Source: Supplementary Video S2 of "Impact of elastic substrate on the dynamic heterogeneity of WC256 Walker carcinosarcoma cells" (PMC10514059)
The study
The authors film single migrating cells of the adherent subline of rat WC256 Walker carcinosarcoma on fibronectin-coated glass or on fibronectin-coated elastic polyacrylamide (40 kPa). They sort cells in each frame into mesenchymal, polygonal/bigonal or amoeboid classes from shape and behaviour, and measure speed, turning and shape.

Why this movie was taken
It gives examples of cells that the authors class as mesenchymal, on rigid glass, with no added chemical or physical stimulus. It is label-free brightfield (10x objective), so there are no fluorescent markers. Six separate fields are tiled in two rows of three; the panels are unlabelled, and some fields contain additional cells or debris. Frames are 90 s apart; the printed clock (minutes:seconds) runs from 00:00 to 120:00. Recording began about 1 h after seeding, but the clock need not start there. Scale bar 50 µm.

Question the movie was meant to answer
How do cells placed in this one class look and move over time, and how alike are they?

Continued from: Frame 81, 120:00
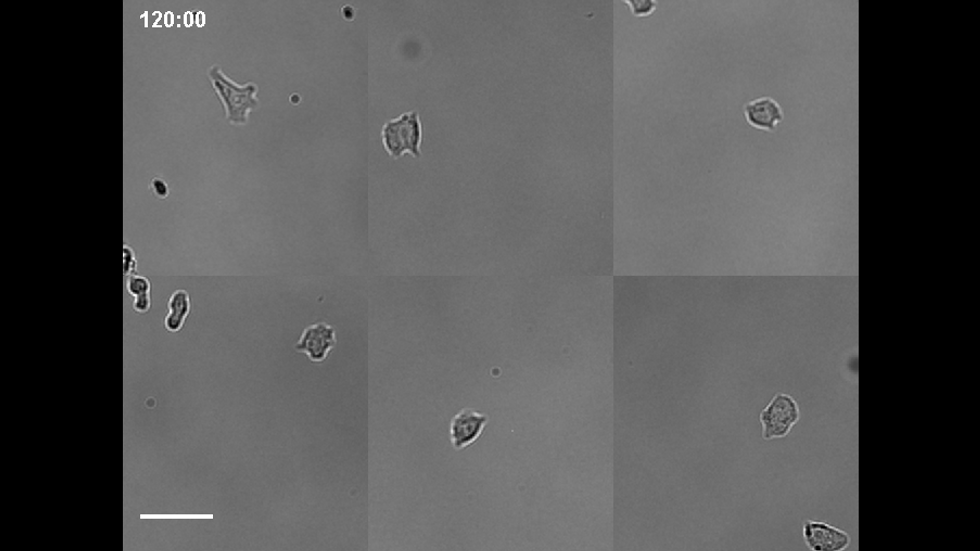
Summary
Walker carcinosarcoma cells crawl by coordinating three processes known from other adherent cells: actin-driven protrusion, integrin grip on fibronectin, and myosin-driven contraction. None is labelled here, so their roles are inferred; in other work, blocking myosin II or its activating kinase slowed adherent Walker cells moving in an electric field [PMC4749172]. Three behaviours appear. The lower-left crawler stays compact and tail-free, averaging about 1.9 µm/min (about 1 to 3 over several minutes) and ending about 115 µm from its start along a wide, bending path. The upper-middle, upper-right and lower-right cells stretch and release, with sudden retractions at 16:30–18:00, 51:00–52:30 and 49:30–51:00. Release sometimes precedes travel, as in the lower-right cell, but not always. The upper-left and lower-middle cells remodel their corners yet end only about 20 µm away, probably because their adhesions persist. Near the crawler, a bystander rounds by 33:00, becomes two-lobed by 54:00, and is two separate cells by 115:30, most likely through division.

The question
The movie answers this partly. Featured cells are alike in continually reshaping between lobes, points and corners without external guidance. They are not alike in travel: net displacement between 00:00 and 120:00 ranges from about 20 to 115 µm. Five cells make about 0.3–1 µm/min along their paths, bracketing the 0.72 µm/min average reported for lamellipodia-forming Walker cells [PMC4749172]; the crawler is the outlier. Outline predicts movement poorly. The lower-right cell changes from spindle (33:00) to fan (63:00) to bent oval (102:00), often moving across or obliquely to its long axis, and ends only about 32 µm away after a long loop. The crawler keeps moving as a lobed, oval, wedge or diamond shape, and the upper-right cell keeps moving after rounding up. So the class looks like a family of changing states. Six chosen examples cannot show how common each is, and without labels the movie cannot test the class boundaries or mechanisms.

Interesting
1. The crawler bends about 45° one way by 30:00, then roughly 190° the other way by 120:00, in spells of turning and straighter running (compare 00:00, 30:00, 63:00, 102:00). Its thick, dark rear margin travels round with the heading, so the front–rear axis probably rotates without being rebuilt. Adherent Walker cells mostly reverse by U-turns when an electric field flips [PMC4749172], which fits. The early opposite turn argues against a fixed left–right bias, and the lower-right cell mostly curves the other way. Tracking many cells would test handedness, and imaging actin and the centrosome could show what shifts.

2. The separated bystander cells are waisted and move about 2.5 µm/min within minutes of parting, resembling cells the authors label amoeboid elsewhere; a similar waisted cell in another of their movies moves at about that speed. New daughters may pass through an amoeboid-like phase before full spreading, perhaps using a contractile constriction. Division is likely, the mechanism speculative. Chromatin and myosin labels, abscission markers and adhesion imaging would test it.

3. The upper-right cell repeatedly becomes a lobe-ringed or knobbly disc (63:00, 87:00), then repolarises by 102:00. This may be a reset after adhesion loss, possibly involving blebs. Recurrence is clear, the cause uncertain. Higher-resolution membrane, actin and paxillin imaging, with mild ROCK inhibition, would test it.

